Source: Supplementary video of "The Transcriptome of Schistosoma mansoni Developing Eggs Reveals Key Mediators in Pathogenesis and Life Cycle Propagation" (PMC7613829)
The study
The authors collect eggs laid in culture by adult S. mansoni worms (NMRI strain) recovered from infected mice. They sequence RNA from eggs at an early (D3) and a late (D6) time point and compare these with published data from eggs taken from rodent livers. Inside the eggshell, the embryo develops into a miracidium, the larva that infects snails.

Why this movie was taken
It is a representative view of the D6 sample. Worms laid eggs for three days at 37°C, were removed, and the eggs were cultured for three more days, so egg ages differ by up to about three days. No treatment, stain or fluorescent marker is described; the image is greyscale, in a single panel. The printed clock runs from 17:37:33 to 17:38:28 (about 55 s). The area in view differs between the first and last frames, so shifts of the whole field should be separated from events in single eggs. Scale bar 50 µm.

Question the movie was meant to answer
What do the eggs look like at this time point, how much do they differ from one another, and what, if anything, changes inside the eggshells during filming?

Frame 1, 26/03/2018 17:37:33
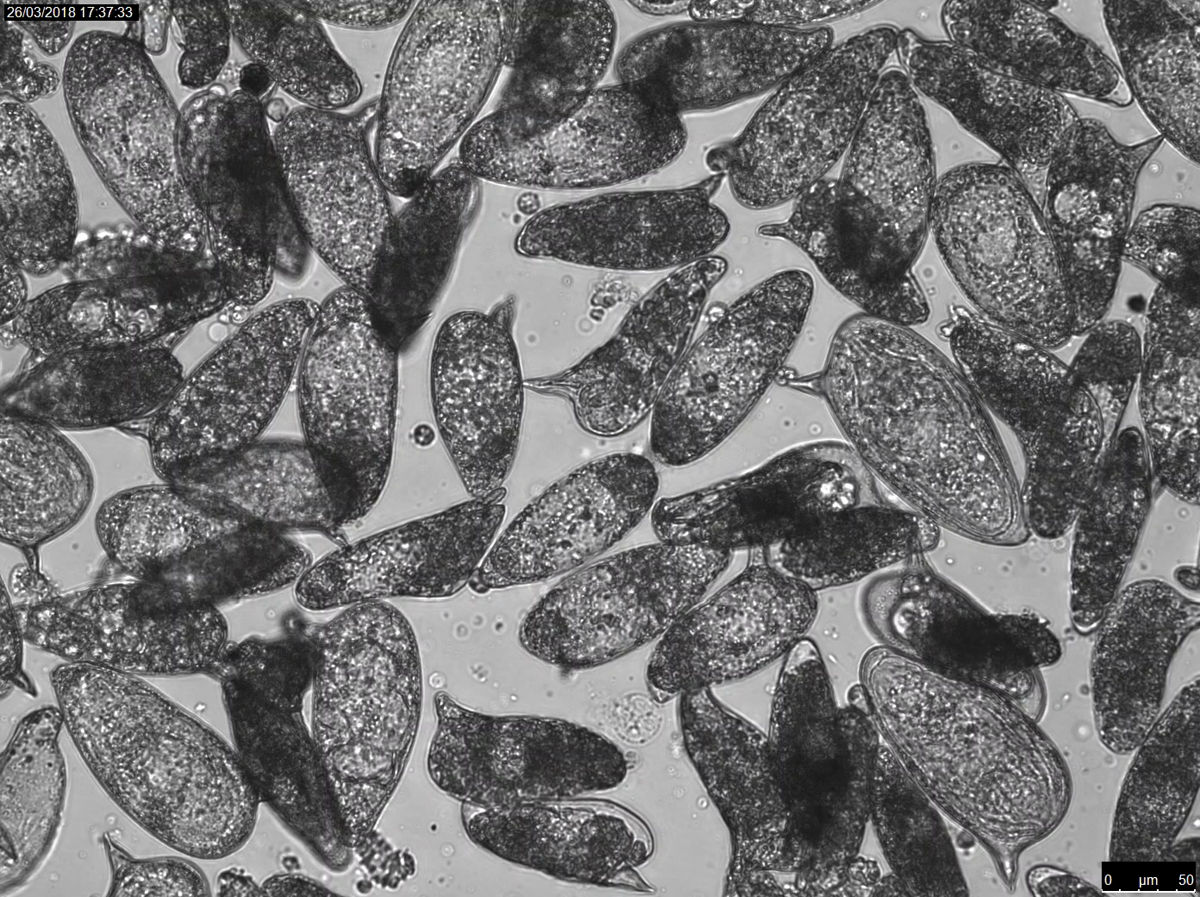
Each *Schistosoma mansoni* egg starts as one fertilised oocyte packed with some 30-40 yolk-rich vitelline cells inside a cross-linked protein shell bearing a lateral spine. From other work, the embryo divides while using these reserves. The egg enlarges, envelopes form beneath the shell, and over about six days a ciliated, muscular miracidium takes shape.

This D6 sample pools eggs laid over three days, so its RNA averages several stages. The movie asks how mixed they are and whether any larva already moves.

The population is clearly asynchronous. Many eggs are small, dark and granular, their light-scattering, probably lipid-rich yolk still filling the shell, which suggests early or arrested development. Others have a paler interior with dark granules toward the ends or margin, consistent with an embryo expanding as vitelline material is displaced and consumed. A few, notably right of centre and at lower right, are broad and translucent, with layered contours beneath the shell that suggest envelopes around an advanced embryo or miracidium.

Some eggs are misshapen, vacuolated or have contents shrunken from the shell, probably failed embryos; abnormal eggs are common in culture. Age alone therefore may not explain the variation. One still frame cannot show viability or movement, and overlapping eggs look artificially dark.

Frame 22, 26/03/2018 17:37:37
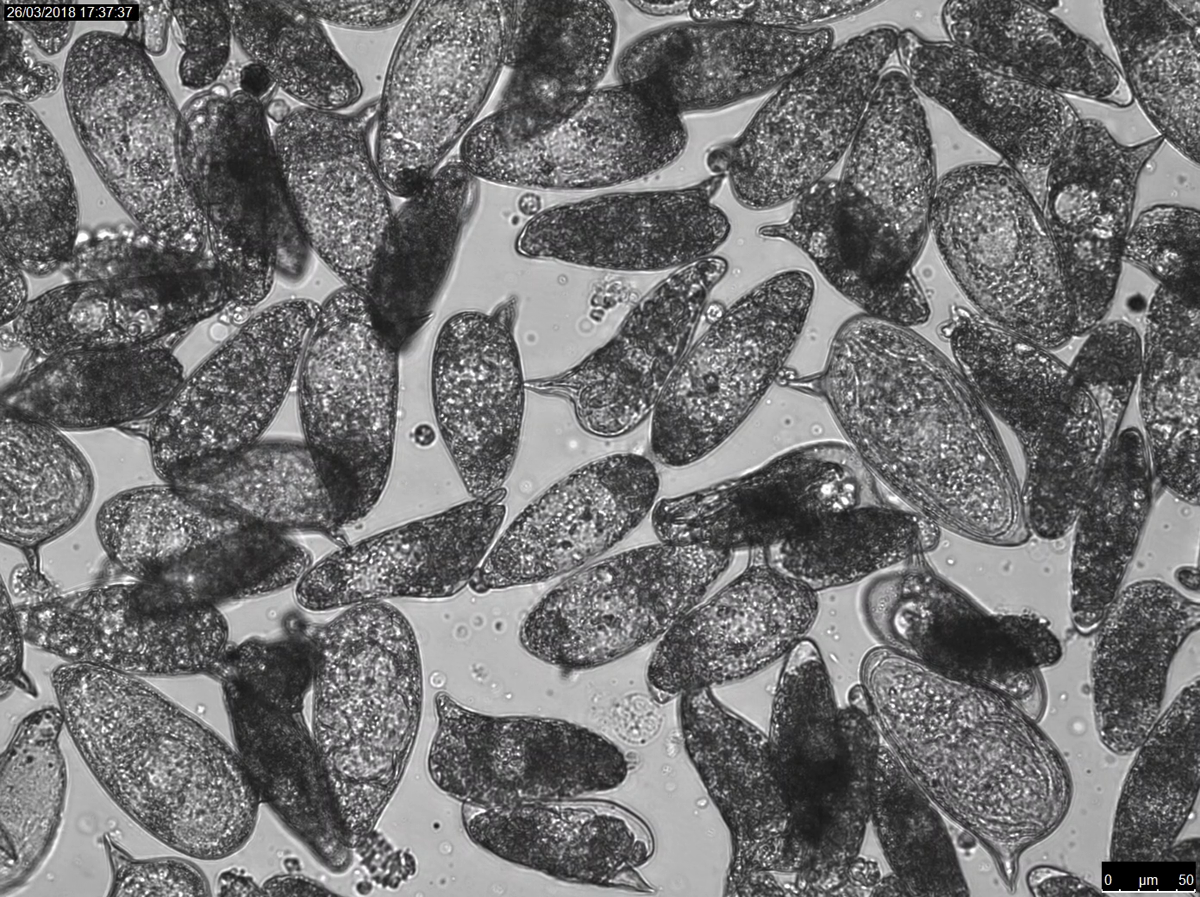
At least two late-stage larvae already move inside their shells in these four seconds. In the broad, translucent egg at lower right the contents stay still until about 17:37:36 and then, within roughly half a second, granules and curved inner contours rearrange across the whole body, while the shell and spine keep their places. The broad egg cut by the left edge is restless from the first second: its inner contents keep changing beneath a fixed shell. The eggs around both stay equally sharp and unchanged, so neither drift nor refocusing explains this.

Only working muscle could reshape a body this fast. From other work, the miracidium has a grid of circular and longitudinal body-wall muscles (PMC11349301), and their contraction inside the envelopes is the likely cause. Both eggs therefore probably hold living, well-developed miracidia.

Nearly all other eggs are static, including the translucent egg right of centre. This is expected in early development, because cleavage, yolk use and envelope formation take hours to days, so stillness cannot separate a living early embryo from an arrested or dead one.

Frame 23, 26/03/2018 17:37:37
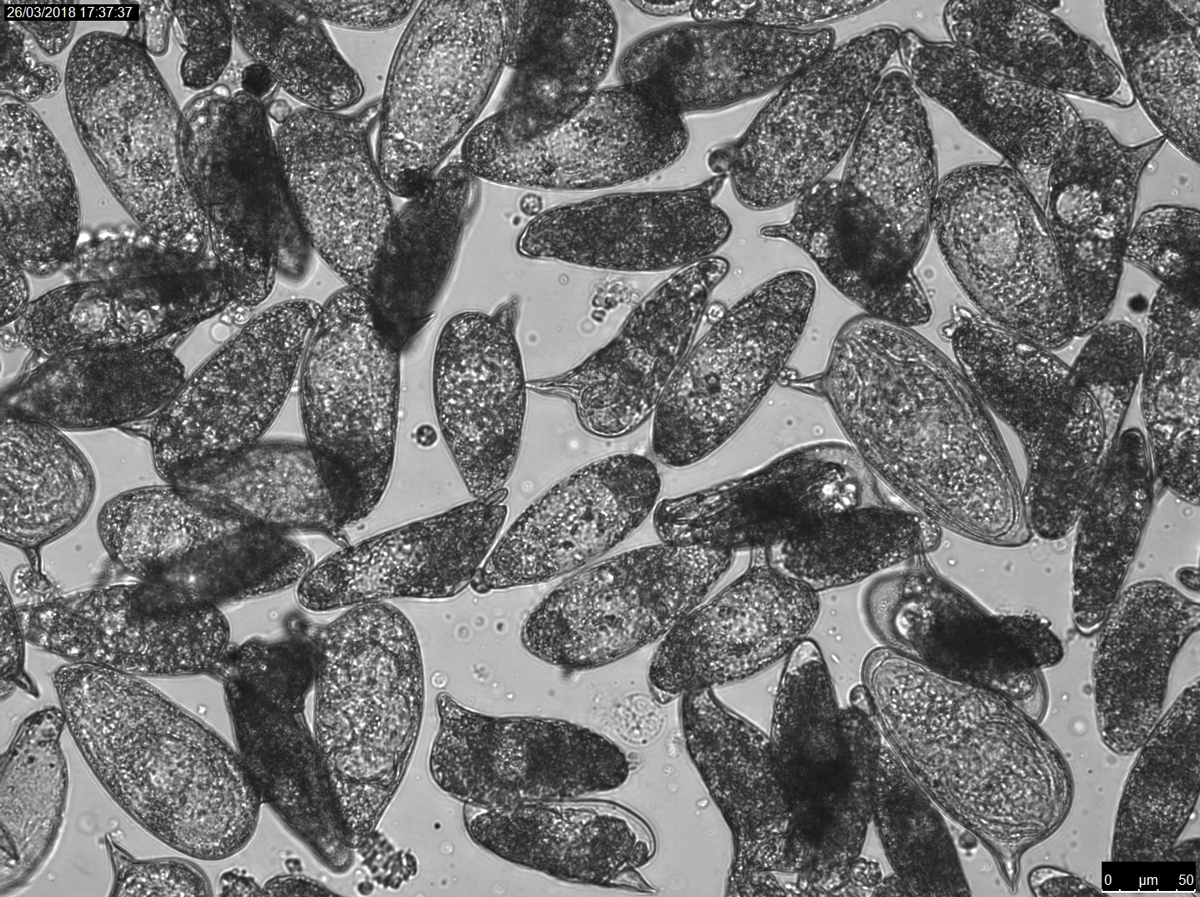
The eggs do not visibly change over this fifth of a second, apart from a drift of under one micrometre shared by shells, spines and yolk granules. The larva at lower right, which has just moved, keeps its new arrangement of curved contours, so it is at least momentarily at rest; the interval is too short to say that its bout is over.

The central eggs still show how mixed the sample is. Some have a pale granular middle with darker material at the poles, probably an embryo growing among the remaining vitelline material, while a neighbour is dark throughout. The tapered, long-spined egg between them has a distorted shell. In schistosomes the shell is moulded in the female's ootype and then hardens by cross-linking (PMC2575399), so this shape was probably fixed at egg formation rather than caused by the embryo.

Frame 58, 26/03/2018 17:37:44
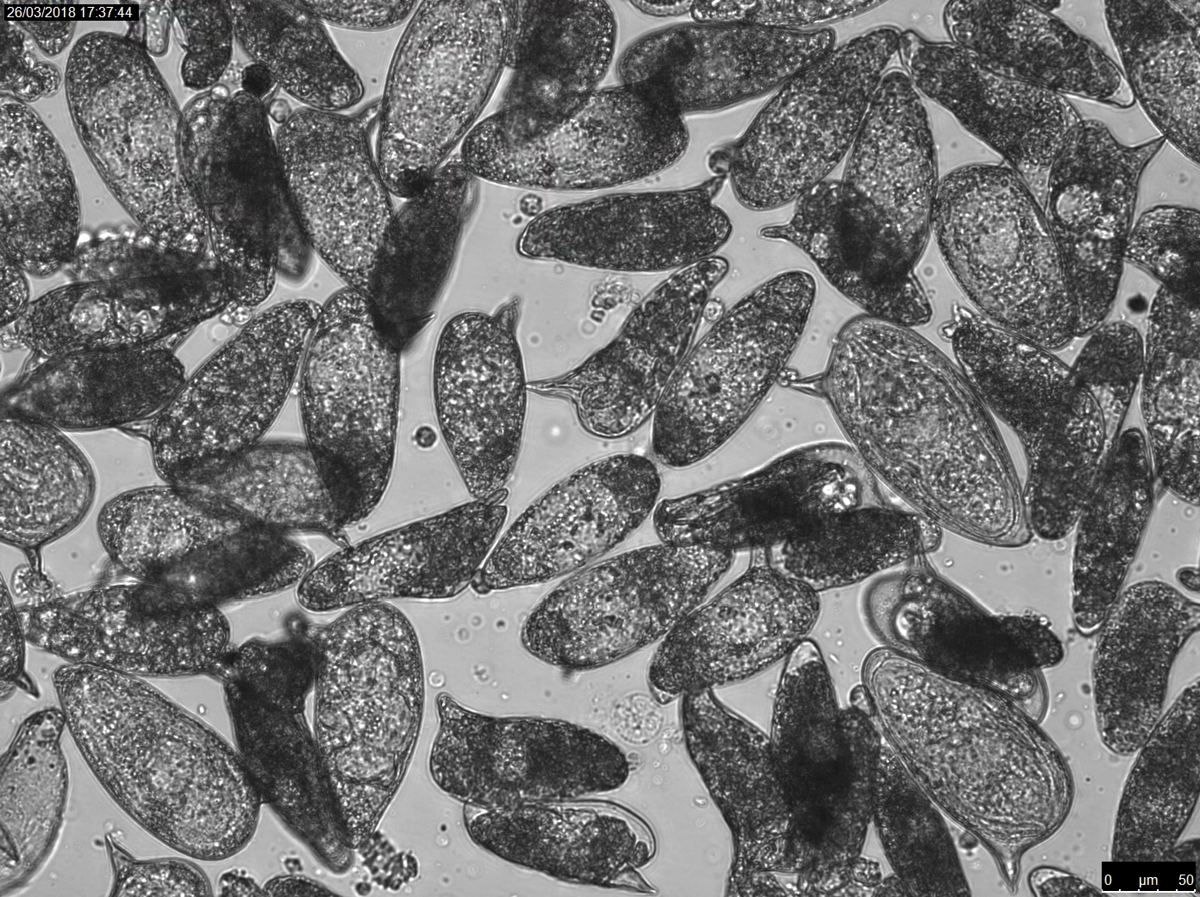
Larvae in at least four late-stage eggs move during these seven seconds, in separate bouts. The egg right of centre, still until now, shifts its granules and inner folds within about a second near 17:37:38. The lower-right larva moves briefly at the same time and again near 17:37:42. The broad, pale egg at lower left, which shows a rounded clear centre, rearranges near 17:37:40 and readjusts over the next one to two seconds. The larva at the left edge stirs on and off. Each bout affects one body only, inside a fixed shell, so these are probably contractions of body-wall muscle rather than drift or focus.

The central eggs behave differently: their yolk granules, the small dark spot in the pale egg and the spines all keep their places, which fits slow development as well as arrest.

No egg opens. In other work, entry into fresh water is the main cue for schistosome hatching (PMC2575399), and living miracidia can be seen moving inside intact shells in host tissue (PMC7815046). Movement here therefore shows living larvae, not hatching.

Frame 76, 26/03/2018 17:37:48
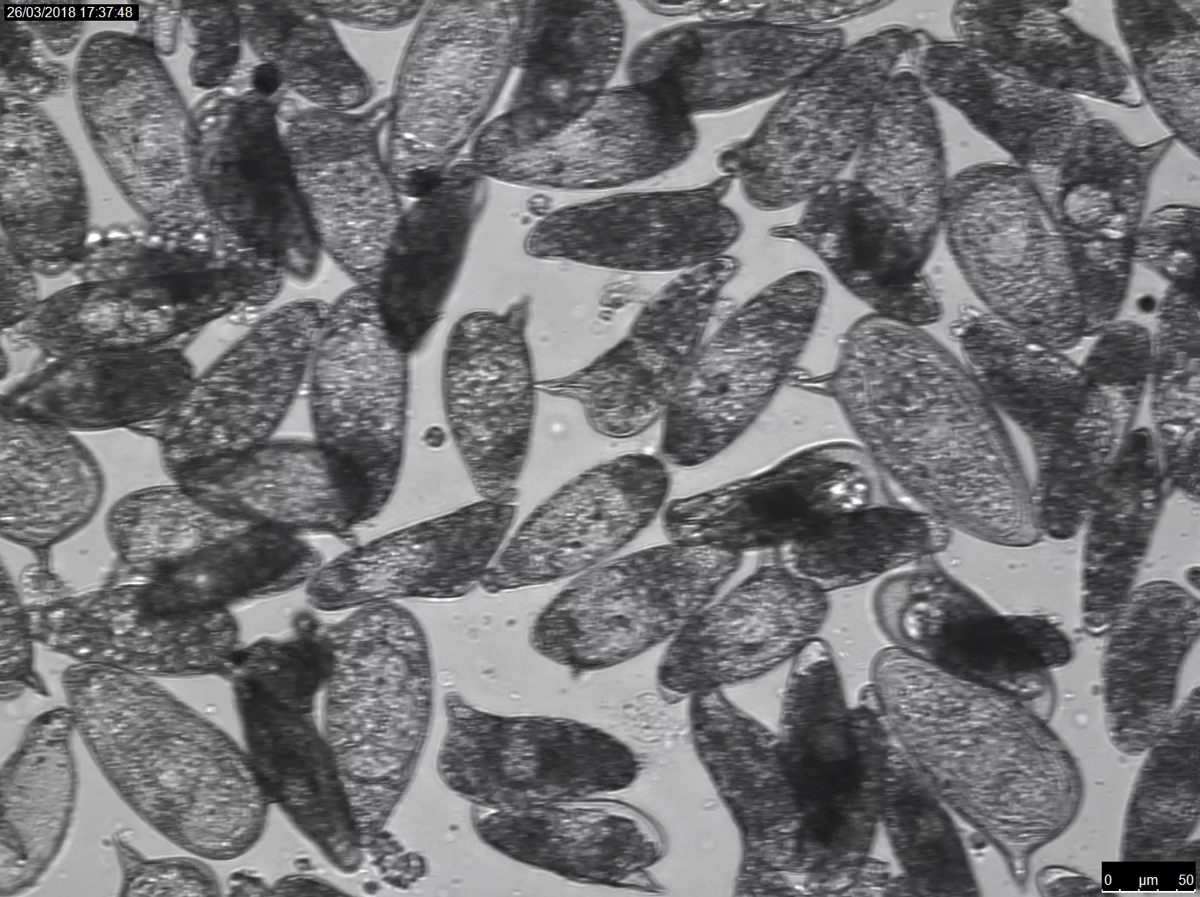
The larva at the left edge keeps moving through most of these four seconds, its granules and folds repeatedly changing place beneath a fixed shell. The larvae right of centre, at lower right and at lower left, which moved earlier, are now almost at rest, with only slow, slight readjustment. Larval activity is thus intermittent and not synchronised between eggs, as expected if each larva drives its own muscle rather than responding to a shared disturbance.

The yolk-rich and intermediate eggs keep their granules and vacuoles in place. At the end, every egg shifts the same small distance together with the loose debris, so the dish or stage is moving. The accompanying blur hides the fine envelope layers in the translucent eggs, and their fading is not a change in the larvae.

Other signs of life may be present but unseen. The miracidium's four ciliated flame cells drive its excretory system (PMC11349301), yet no steady local flicker can be made out; about five frames per second may be too slow to show their beat.

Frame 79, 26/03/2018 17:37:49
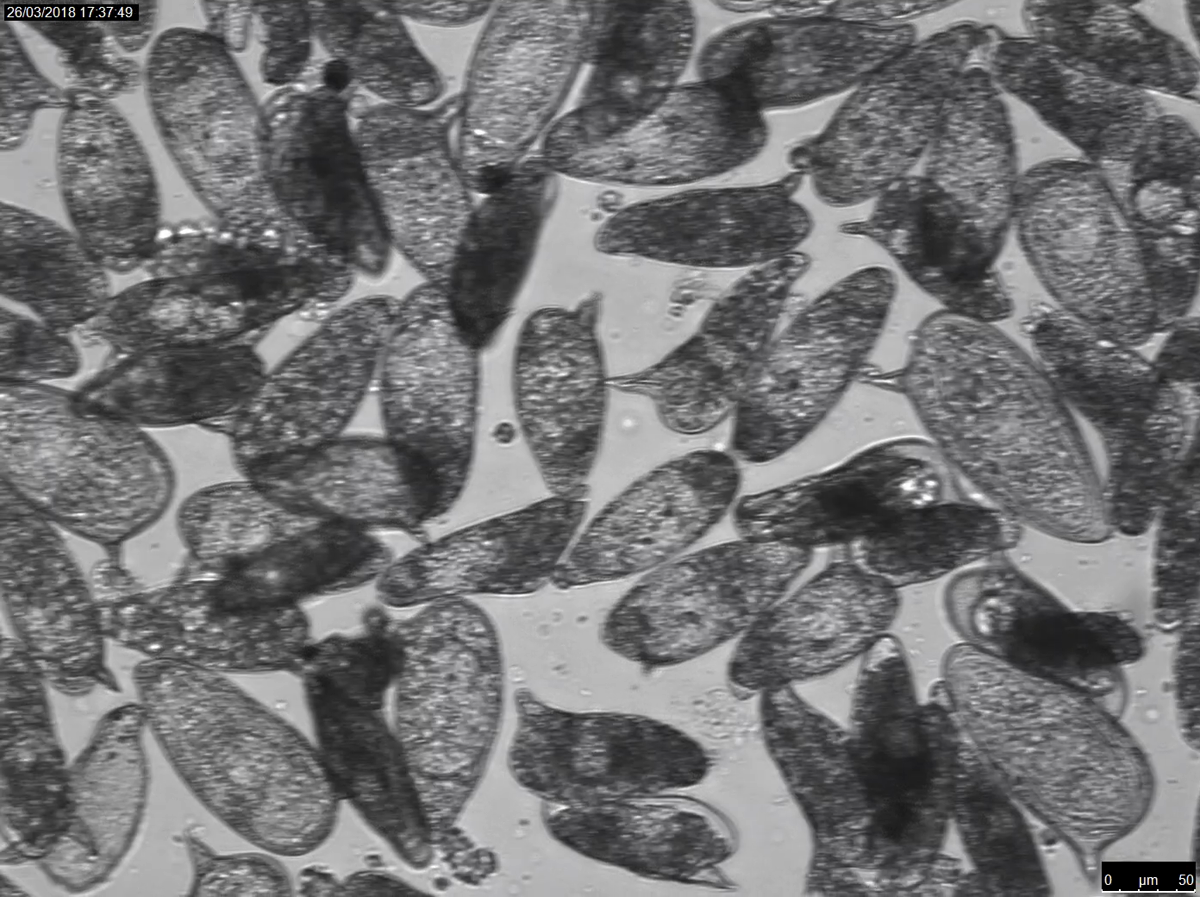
The whole culture is carried sideways by about 38 µm in roughly half a second, so this is the stage or dish being moved to a new area. All eggs and the loose material between them travel together, and the central eggs keep their touching spines and shell contacts; larvae moving inside closed shells would not displace the eggs in this way. Motion blur hides granules and envelope layers throughout, so a brief larval contraction would be missed and this interval says nothing about motility.

The shift brings the restless egg at the left edge more fully into view. It is broad and pale, with contents filling the shell down to its spine, as expected of a late embryo; in other work mature eggs are much larger than immature ones (PMC7815046). Nearby eggs are narrower and darker, as expected if yolk still dominates, whether because they are younger or because they have arrested.

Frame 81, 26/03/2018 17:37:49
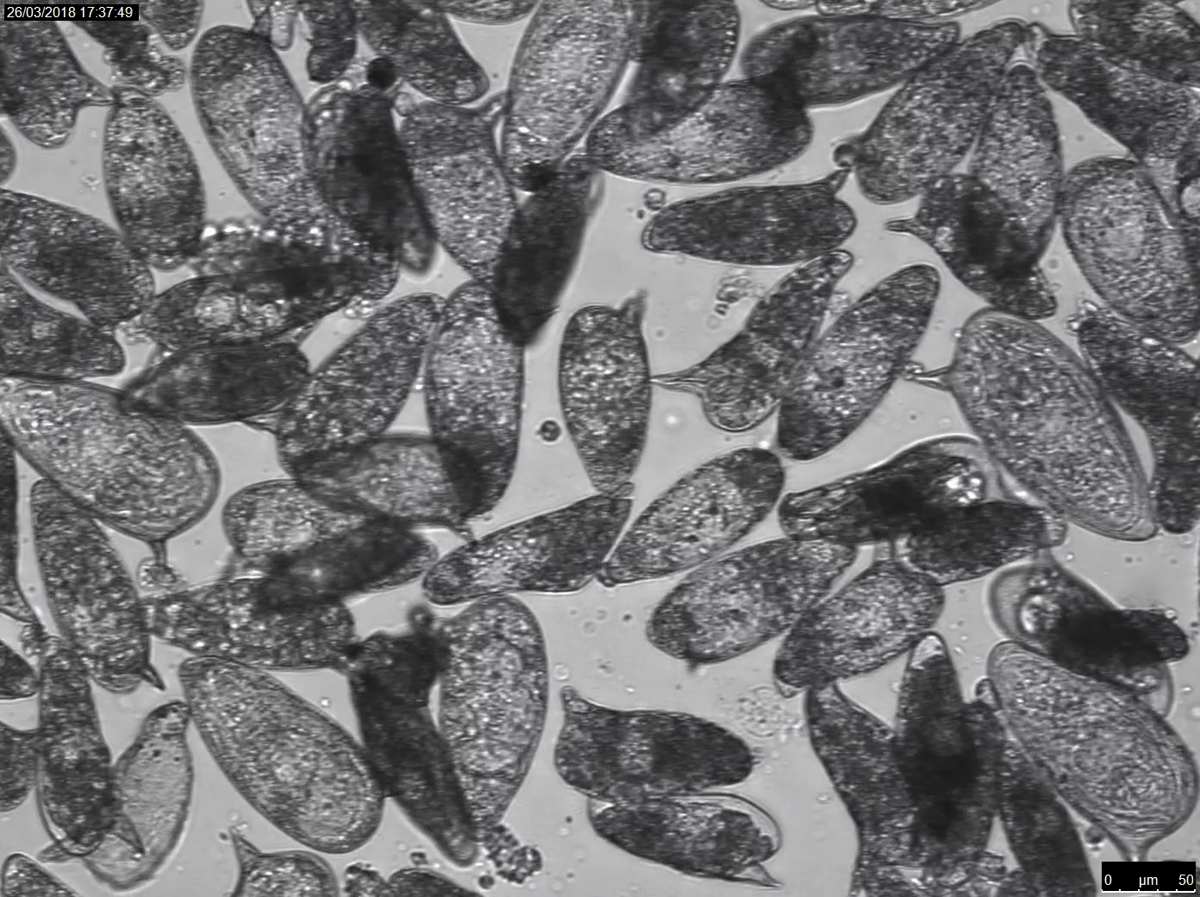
The culture travels about another 24 µm and begins to slow, and each egg keeps its neighbours and spine contacts. Granules and contours start to reappear in many eggs at once, which reflects the field slowing rather than larvae waking. Blur still hides small contractions, so no larva can be called still over this short interval.

The partly clearer view adds to the staging. The broad, pale egg at the left edge, whose contents were stirring before the shift, shows fine curved lines near its spined end that fit a larva within envelopes. The lower-right egg and the one right of centre, whose contents also moved earlier, keep their broad shape and pale, granular bodies.

The eggs newly exposed along the left edge are mostly dark and granular. Yolk-rich eggs, whether young or arrested, therefore still make up much of this D6 sample.

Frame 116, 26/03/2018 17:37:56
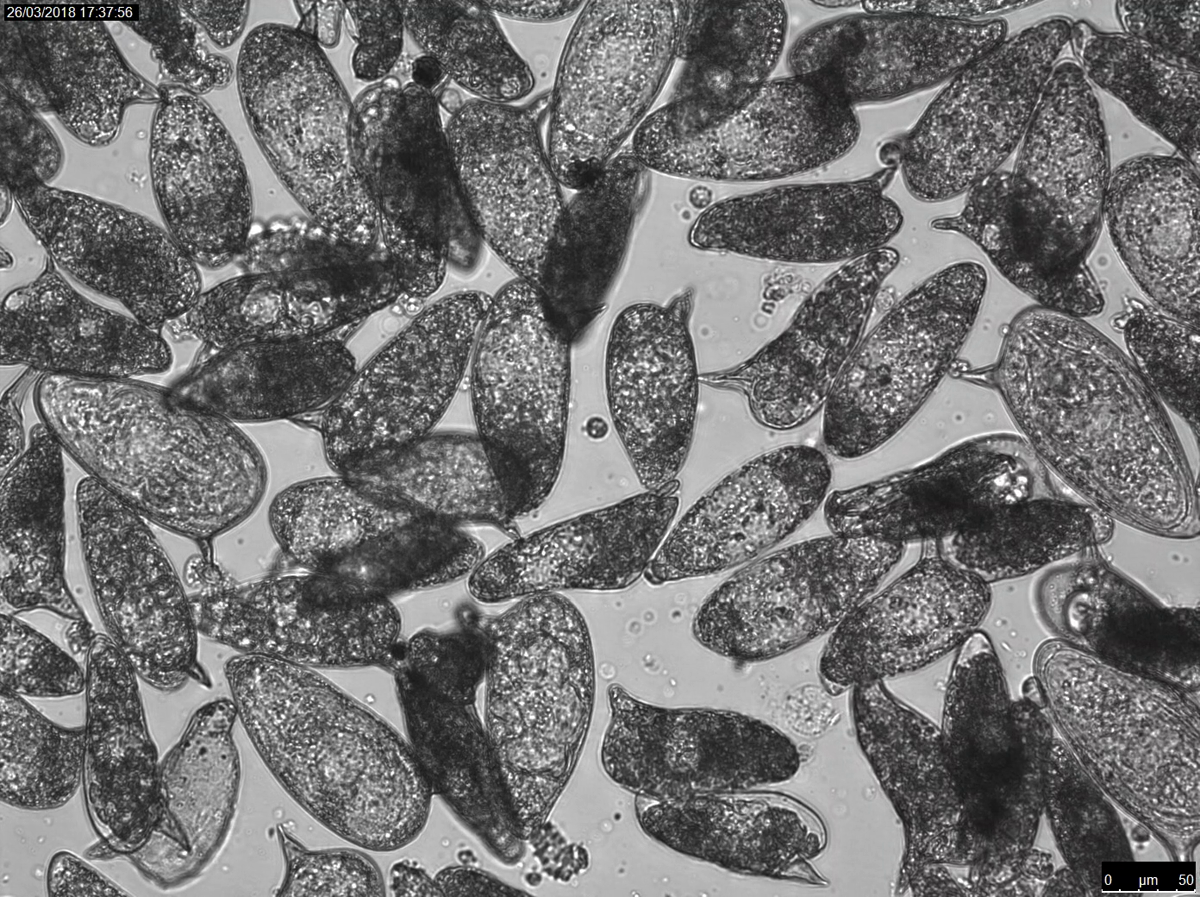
Two late-stage larvae move during these seven seconds. The broad, pale egg at lower left, with the rounded clear centre, rearranges its contents near 17:37:50 and again from about 17:37:54, when granules around the clear centre regroup. The broad egg near the left edge, now wholly in view, stirs briefly at first and then more strongly from about 17:37:55, its wavy, curved folds changing place while the shell and the eggs beside it stay fixed. This supports a folded miracidium with working muscle.

The larvae right of centre and at lower right, which moved earlier, now stay almost still apart from slight adjustments, so they are probably resting. Around and after the small stage movements the other eggs keep their spine contacts and yolk patterns, and the small dark spot in the pale central egg keeps its place, so refocusing does not explain the changes in the two moving eggs.

Their dark, granular neighbours do not change. Motile larvae thus lie directly among yolk-rich eggs that are younger or arrested.

